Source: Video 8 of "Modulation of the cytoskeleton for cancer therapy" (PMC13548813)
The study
The author develops computer vision software to detect and track fluorescent features of the cytoskeleton in time-lapse microscopy, and applies it to microtubule and actin dynamics, including in drug-treated and patient-derived cancer cells.

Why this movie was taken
It is cited in the methods on detecting fluorescent speckles. In speckle microscopy only a small fraction of the tubulin or actin subunits is labelled, so clusters of a few fluorophores appear as small dots that serve as marks on the polymer. The movie has no caption. The elongated bright body is presumably a mitotic spindle with labelled tubulin, but the paper does not state this, nor the cell type or extract, treatment, frame interval or scale. The text refers to filtered (difference of Gaussians) images, yet the frames look like unfiltered greyscale fluorescence, so the match rests on the file number. Single panel, 304 frames, no printed clock or scale bar.

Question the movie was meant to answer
Can individual speckles be told apart from the background, and how do they behave over time?

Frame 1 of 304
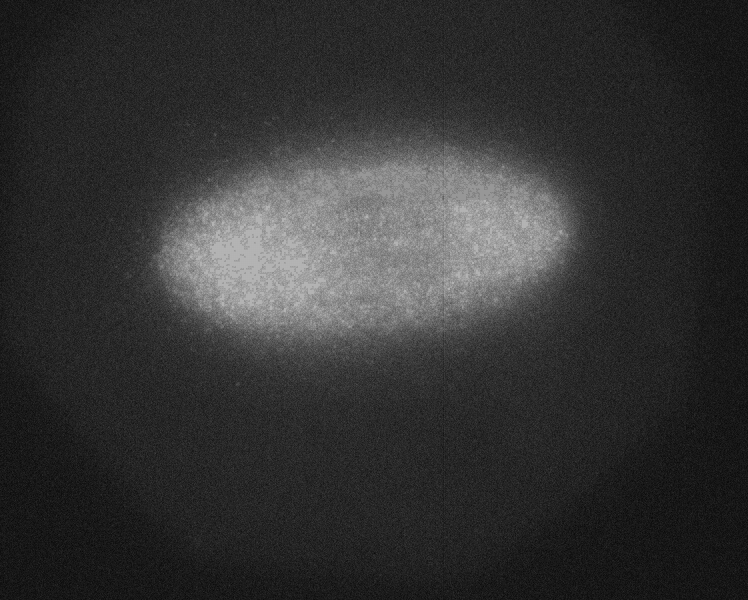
The body is presumably a mitotic spindle, the microtubule machine that aligns and separates chromosomes. In spindles studied elsewhere, many dynamic microtubules overlap in an antiparallel array. Motors such as kinesin-5 slide them apart and cross-linkers and dynein gather their minus ends at the two poles, so the spindle holds its shape while its tubulin is constantly replaced.

Because only a small fraction of tubulin carries a label, a microtubule picks up dye unevenly as it grows, and a chance cluster becomes a speckle. The speckle should appear when that stretch assembles, move with the lattice, and vanish when the stretch depolymerises, so tracking speckles can report both sliding and turnover.

Here the spindle is already bipolar and its polymer is dense, with tubulin signal filling a tapered ellipse and standing well above the surroundings. The signal is stronger toward both ends and dimmer across the middle, where chromosomes probably exclude microtubules, as in metaphase; no DNA label confirms this. One half is brighter, from more polymer or from tilt, focus or uneven illumination, and its plateau of uniform grey hides speckles there. Elsewhere fine grains stand out weakly, and a few isolated dots lie outside the spindle. A single frame cannot separate true speckles from noise; persistence and coherent movement will be the test.

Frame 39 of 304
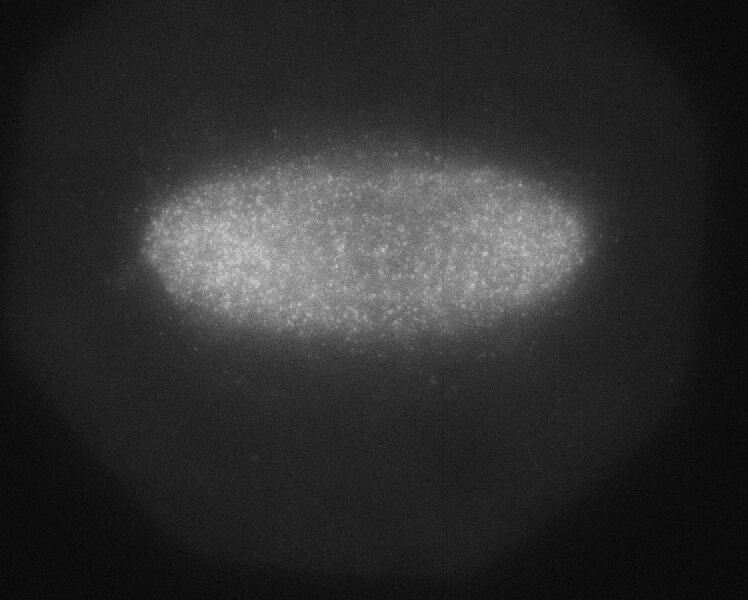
The spindle stays bipolar while lengthening and turning, and its tubulin speckles already stream toward the two poles. In each half most speckles that can be followed move poleward, at roughly 1% of the spindle's length every ten frames. Near the middle two populations pass through each other in opposite directions. This is what antiparallel microtubules sliding apart should look like, and in extract spindles kinesin-5 (Eg5) promotes such flux (PMC10284841), though no motor is visible here.

The tips move apart by roughly 7%, gradually and on both sides, without widening. Each pole recedes at about two-thirds of the speckle speed, as expected if sliding outpaces loss of polymer at the poles. A spindle settling flatter could add to the apparent length, and its axis swings about 5°. The dim middle persists with no gap, so nothing indicates anaphase.

Speckles stand out far better after an abrupt drop in background and noise at frame 10, an exposure change rather than new assembly. Scattered dots outside may be short polymers or aggregates.

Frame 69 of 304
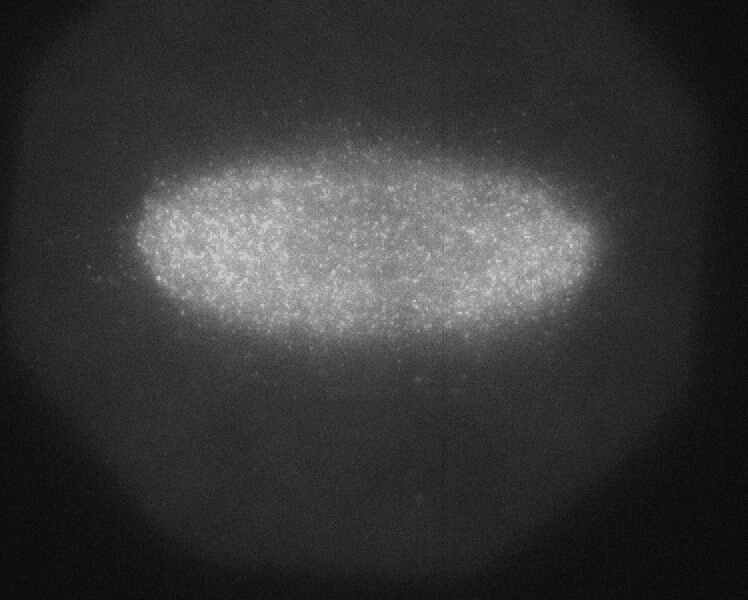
The spindle keeps its bipolar, metaphase-like form and goes on lengthening, its tips moving apart by roughly another 3-4% while it widens by about 2%. Its speckles keep sliding poleward in both halves at the same speed as before, while each pole recedes at only about 60% of that speed. The rest must be lost or slowed near the poles, and speckles there do move more slowly than those farther in. Tilting into the focal plane could add to the lengthening, but cannot produce opposed streams. The dim middle persists without opening, so anaphase is still not evident. One half stays about 10% brighter than the other.

Many tubulin features now pass the persistence test, which random camera noise would not. A small speckle cluster on the flank near the middle emerges partway through, holds nearly the same position for about fifteen frames, then is lost. It lies where the opposed streams mix, so its stillness need not mean that its microtubules are still. A dot outside the spindle lasts throughout and drifts slightly, suggesting a real aggregate or short polymer.

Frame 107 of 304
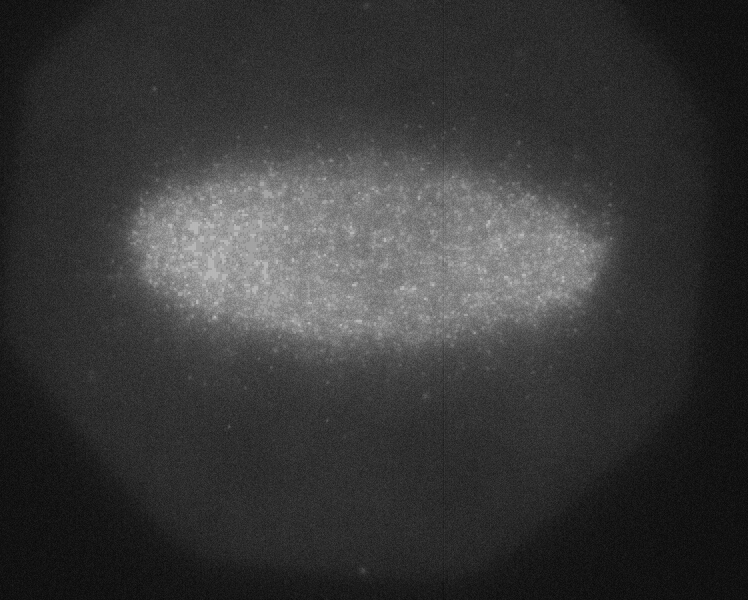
The spindle elongates more slowly: its tips move apart by roughly another 3-4%, and it widens by about 2%. Yet the speckles slide poleward as fast as before, so each pole now recedes at only about 40% of the speckle speed. Sliding has not weakened; more of it is being offset, probably by polymer lost near the poles or by microtubules slowing there. With about 15% gained since the start, tilt alone would require an initially steep spindle, though some flattening of the sample remains possible. The half that will stay dimmer also tapers, its outer end narrowing by about a tenth. The middle fades into its surroundings rather than splitting, so anaphase remains unsupported.

A short speckle cluster just off the midzone keeps nearly the same place over the last several frames, within the zone where oppositely moving speckles mix. The dot outside the spindle survives the interval and drifts slightly farther from the array. Finer speckles travel poleward for several frames before vanishing through turnover, bleaching or defocus.

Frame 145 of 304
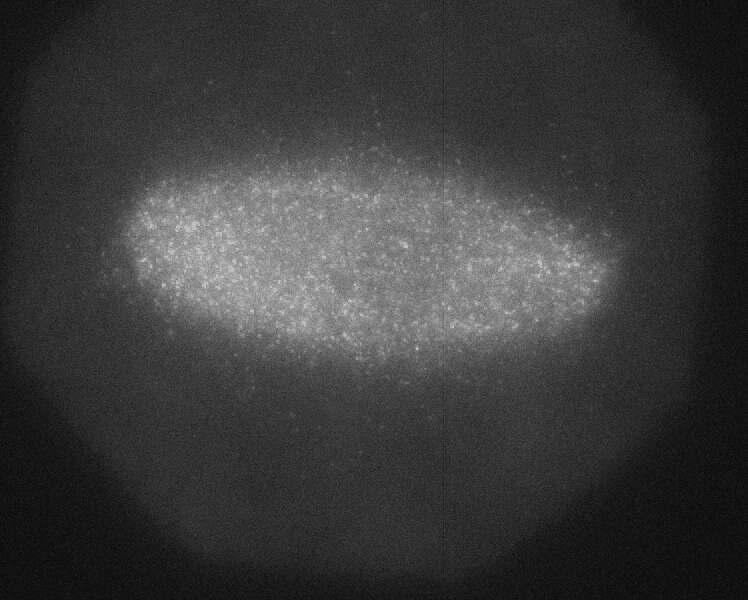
The spindle now nearly holds its length while its microtubules keep sliding. The tips separate by only about 1%, yet speckles in both halves still stream poleward at about 1% of the spindle's length every ten frames, and two opposed streams still cross in the middle. Constant length with continuing flux means that outward sliding is now almost fully offset near the poles. In a model of metaphase spindles, length settles where sliding, plus-end growth and minus-end loss become equal (PMC12478053); minus-end loss itself is not visible here. A spindle that has finished settling flat would also stop lengthening, so tilt may have contributed to the earlier growth.

The whole axis turns by about 3°, with the poles swinging in opposite directions, probably through flow or cytoskeletal forces acting on the spindle as a unit. The narrower end tapers a little further. The middle stays joined, giving no sign of anaphase.

Individual speckles appear and vanish while the overall shape endures, as turnover would predict, although defocus and bleaching contribute. The long-lived outside dot remains visible for about half the interval, then weakens.

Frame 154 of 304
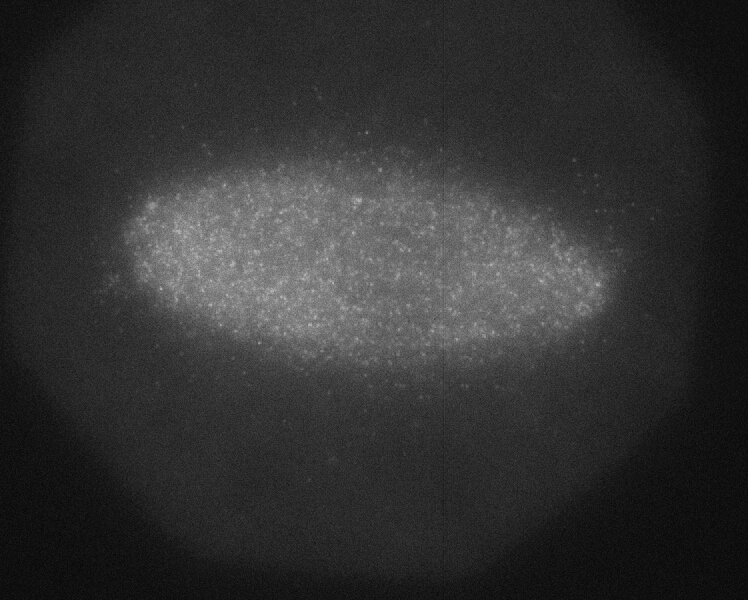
The spindle holds a steady length while its tubulin keeps fluxing, which supports a balance between sliding and loss. Its tips are no farther apart than before and its width is little changed, yet speckles in the two halves move apart, each shifting poleward by nearly 1% of the spindle's length over these nine frames. The axis barely turns, and the two halves stay joined, so anaphase is not evident. Spindle and surroundings dim together at the end after fluctuating, which points to illumination or focus rather than microtubule loss.

Two brighter speckle clusters stand out because they stay nearly still. One near the midzone lasts throughout, fading and recovering, and another, closer to the flank, becomes distinct about halfway through. Both are probably several speckles within crowded, overlapping microtubules, where the opposed streams cancel in the sum. They are exceptions to the poleward movement of the array, not evidence against it. By contrast, a dot outside the spindle drifts steadily along its flank, possibly an aggregate or short polymer carried by flow or a motor.

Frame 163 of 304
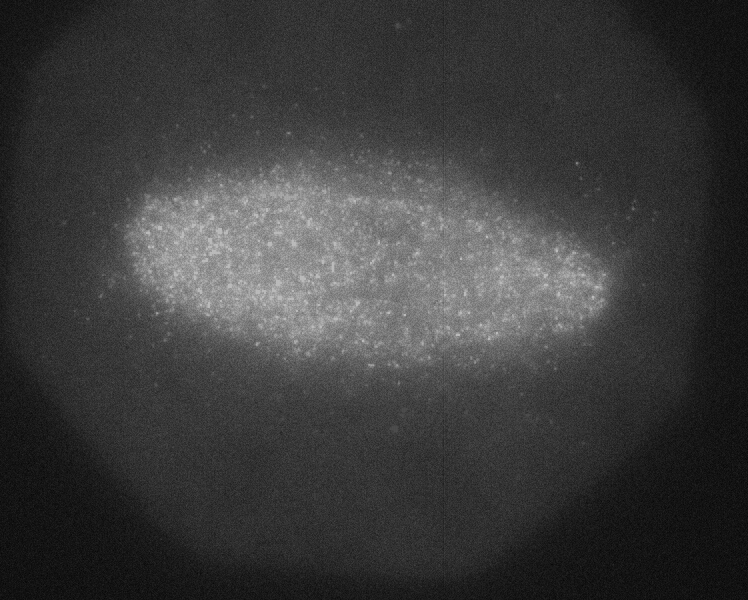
The spindle holds its steady length and bipolar form while polymer keeps moving through it. Its tips stay the same distance apart, but speckles in both halves go on sliding poleward by nearly 1% of the spindle's length in nine frames, and fade as others appear. This is a moving steady state, in which the array endures while its tubulin travels and is exchanged. The two halves remain joined, so there is still no sign of anaphase. Within the middle, a speckle-poor patch looks somewhat clearer late in the interval, perhaps where chromosomes exclude microtubules, though a focal shift could also expose it.

The bright tubulin cluster near the flank fades within a few frames without visibly moving toward a pole. A short row of weaker speckles lies near its place by the end, possibly along a bundle, but cannot be linked to it. Depolymerisation, bleaching or defocus could account for the loss. A dot outside the narrower half persists with only slight drift. Spindle and surroundings brighten together, so this isn't evidence of added polymer.

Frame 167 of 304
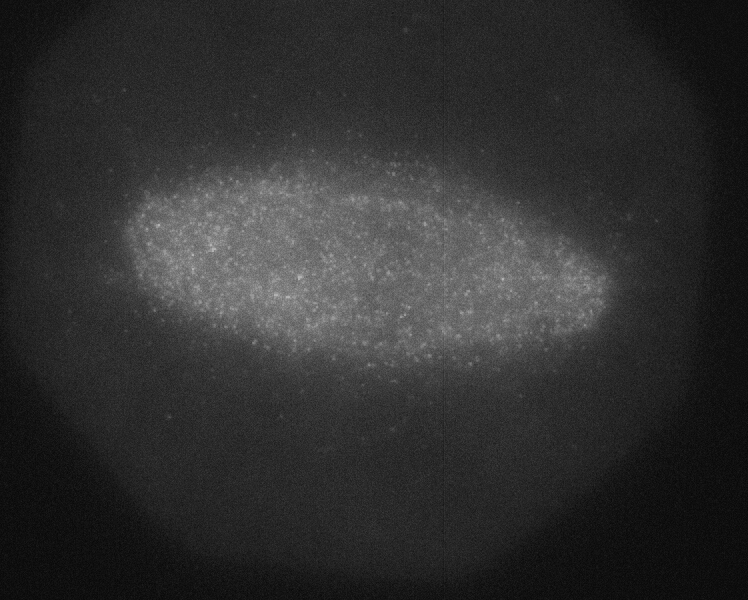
The spindle keeps its length and bipolar shape, with both halves still joined across the middle, so nothing suggests anaphase over these few frames. Sliding continues even in this short time: averaged over each half, the speckles shift toward their own pole, by only about 0.4% of the spindle's length, too little to see easily for any one speckle. Tubulin signal falls in the spindle and its surroundings together, mostly in the last frame, which points to illumination rather than microtubule loss.

Two groups of tubulin speckles outlast the finer grains. The short row near the flank, beside the speckle-poor middle, remains visible throughout without clear poleward movement. This strengthens the idea of a microtubule bundle, perhaps one skirting chromosomes, although renewed speckles along the same bundle could look like one lasting row. A compact cluster inside the broader half also stays nearly in place while its individual grains change, so it may be a dense local region of polymer rather than one persistent mark.

The dot outside the narrower half lasts for most of the interval, then is lost as the signal dims, so its disappearance needn't mean depolymerisation.

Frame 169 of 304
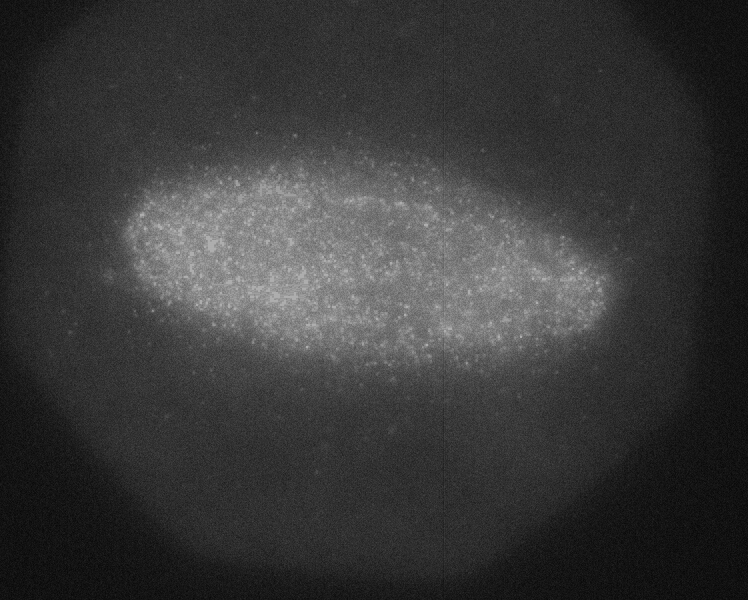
The spindle holds its length and bipolar form over these two frame steps, its halves still joined across the middle, so nothing suggests anaphase. The two halves' speckle patterns shift apart very slightly, each toward its own pole, in keeping with the continuing flux, although two steps are too few to judge a single speckle. Tubulin signal rises in the spindle and its surroundings together, too quickly and uniformly for new assembly, which points to illumination recovering. In the broader half the brightest patches flatten into uniform plateaus, a loss of image detail from video compression that hides speckles within the compact cluster there, though the cluster itself stays in place.

The short row near the flank persists beside the speckle-poor patch without moving toward a pole, as expected if it marks a bundle that outlasts its individual grains. By contrast, a bright speckle in the broader half near the middle weakens within one frame step while its surroundings do not dim. Local depolymerisation could do this, but so could bleaching, blinking or slight defocus, and the plateau then prevents further tracking.

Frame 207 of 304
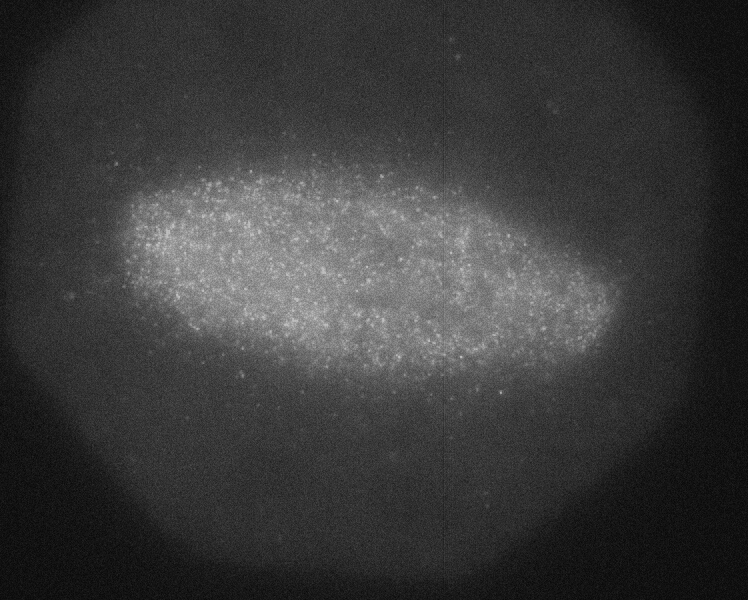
The spindle keeps a nearly steady length and bipolar form while tubulin streams through it. Speckles leave the middle in opposite directions, fastest near the centre and slowing toward each tip, as they must if the poles stay put and polymer is lost or gathered there. The halves remain joined, so anaphase is still not evident. The axis swings about 2° further, reaches its greatest tilt near frame 202 and then starts back. The narrower end becomes clearly more tapered, its outer part narrowing by roughly a fifth while the other end does not, through tighter gathering of microtubules there or through tilt.

The short row of tubulin speckles near the flank survives roughly the first half of the interval, then is no longer distinct, so that presumed bundle has disassembled, lost its label or left focus. Later, a band of speckles builds up in the narrower half, across the spindle axis just poleward of the middle. It shifts poleward by about 1% of the spindle's length, more slowly than most speckles around it. It may mark many neighbouring microtubules packed beside the chromosomes, though a focal shift could also reveal it.

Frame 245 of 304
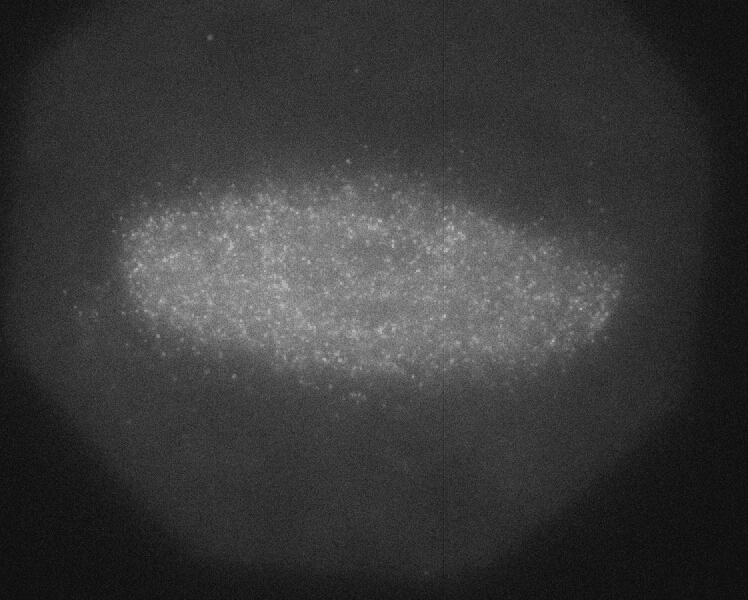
The spindle keeps its bipolar form and near-constant length while poleward flux continues at an unchanged rate in both halves, so its steady shape still rests on moving polymer. Its axis swings back by nearly 4° and the whole array drifts sideways, so something, perhaps flow, moves the spindle as a unit.

The transverse speckle band in the narrower half goes on creeping poleward and is indistinct within about ten frames. That short life fits turnover or a passing focal plane better than a lasting dense zone beside the chromosomes. The middle is no longer dim overall: it is nearly as bright as the broader half and brighter than the narrower one. Late in the interval it instead shows local speckle-poor patches, with faint streaks along the axis between them, perhaps chromosomes separated by microtubule bundles. The surrounding halves stay joined, so anaphase is still not evident.

Outside the flank, a small group of dots persists over roughly the last 13 frames with little drift, suggesting real polymer or an aggregate rather than noise. The whole spindle dims, the narrower half somewhat more, probably through illumination, bleaching or focus.

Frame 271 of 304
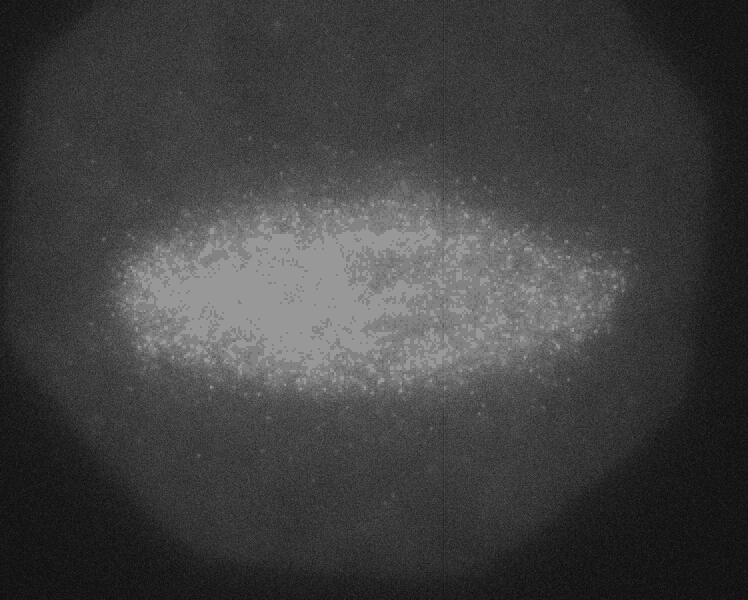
The spindle holds its length within about 1% while turning as a unit: its axis swings gradually by roughly 5°, continuing the earlier swing, and it drifts sideways. Flow or cytoskeletal pulling could supply the torque. Inside it, speckles still slide apart toward the two poles at the same rate, so turning does not interrupt flux. At the narrower end, one corner extends as a thin tuft of speckles from about frame 258. A few microtubules splaying from the pole could do this, but so could a new focal plane through a tilted or rolling spindle. The broader end changes little.

The speckle-poor patches and axial streaks in the middle reappear through most of the interval, which strengthens the reading of chromosomes separated by microtubule bundles. The halves stay joined, so anaphase is still not evident.

A tubulin cluster in the broader half lasts well over ten frames, shifting sideways with the turning spindle but not clearly poleward, unlike the speckles around it. It may be anchored or a dense crossing of microtubules. The flattening of the broader half at 271 comes with almost no rise in brightness; it is lost image detail, not assembly.

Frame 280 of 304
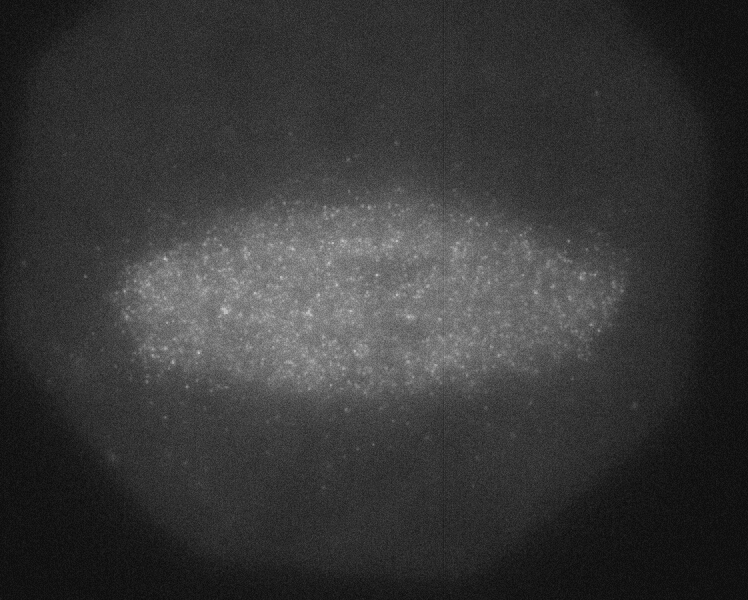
The spindle holds its length and bipolar form while its fine tubulin speckles keep streaming poleward and being replaced, so the array is stable with flux and turnover inside it. The flattening of the broader half clears within about two frames, confirming that it was lost image detail, and spindle and surroundings then dim together. The speckle-poor patches in the middle, with axial streaks between them, persist between joined halves, so anaphase is still not evident.

With the plateau gone, a compact tubulin cluster in the broader half, about a fifth of the way in from its pole, can be followed from frame 273 to 280. It outlasts its finer neighbours and, relative to the spindle, creeps only slightly poleward, a few tenths of a percent of the spindle's length. That is close to what flux predicts for its place, because speckles in this spindle move more slowly toward the tips than near the middle. It is therefore probably a bright group of marks on microtubules carried with the array; a trapped aggregate would not have to move at all.

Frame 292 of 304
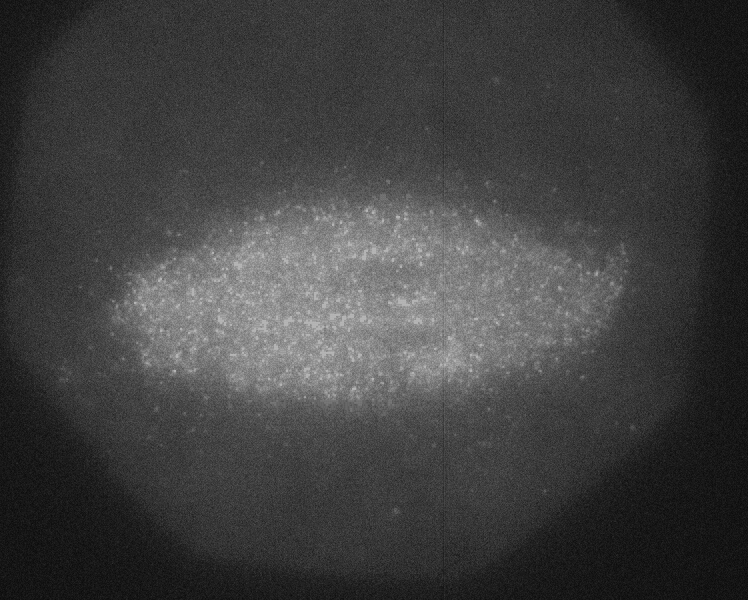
The spindle keeps its length and bipolar form while speckles continue to slide toward both poles at the usual rate. The compact tubulin cluster in the broader half creeps a little farther poleward until about frame 283, weakens and becomes hard to tell from its neighbours. Local depolymerisation, bleaching or defocus could end it, and its movement with the flux makes a permanently trapped aggregate less likely. The flattening at 286 clears within about two frames and is lost image detail, not assembly.

The middle shows short, parallel rows of speckles along the axis, flanked by speckle-poor patches and clearest from about frame 288. The rows keep their places to 292, strengthening the reading of microtubule bundles passing between chromosomes, although a better focal plane could reveal them. The halves remain joined, so anaphase is still not evident.

At the narrower end, the tuft of speckles beyond one corner persists and curves, perhaps because pole microtubules are splaying or rolling into focus, and this end broadens again. The other end becomes more pointed. Outside the narrower half, a dot drifts gradually away from the spindle, probably carried by flow.

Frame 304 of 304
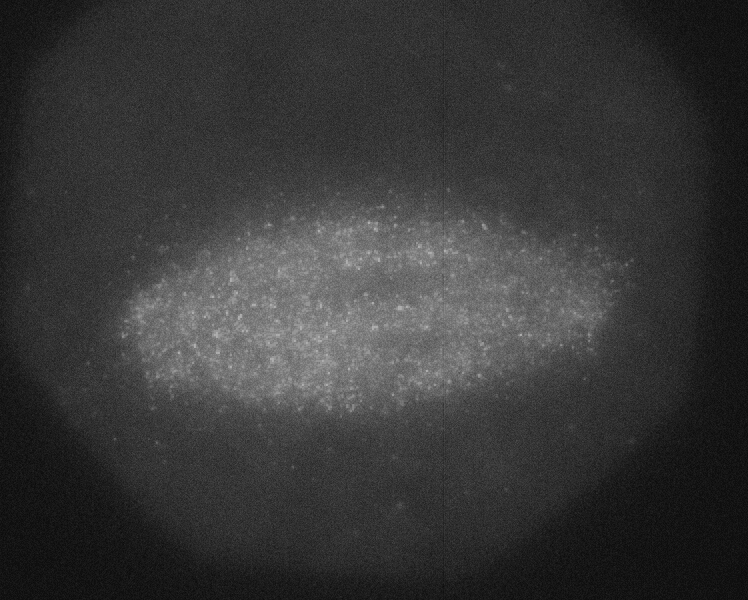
The spindle ends the movie bipolar, still fluxing and only slightly shorter, by about 1-3% over this interval. Its speckles slide toward the two poles at about 1% of the spindle's length every ten frames, the same rate as at the start, while individual marks are replaced, as expected of an array that turns over its tubulin. It drifts sideways and turns about 2° as a unit, and the halves stay joined, so anaphase is never evident.

The middle keeps its speckle-poor patches and axial rows from 292 to 304, although individual grains change. This supports bundles between chromosomes that outlast their marks, but without a DNA label it remains an inference. The curved tuft at the narrower end loosens by 304 into scattered speckles, with others trailing from the opposite corner, perhaps splayed pole microtubules or a different focal plane; its loss accounts for part of the shortening. The flattening at 301-302 and dimming at 304 are not polymer changes.

A dot outside the spindle persists with little drift, so it is real material rather than noise. Overall, persistent speckles can be told from background, and their movement shows antiparallel poleward flux.

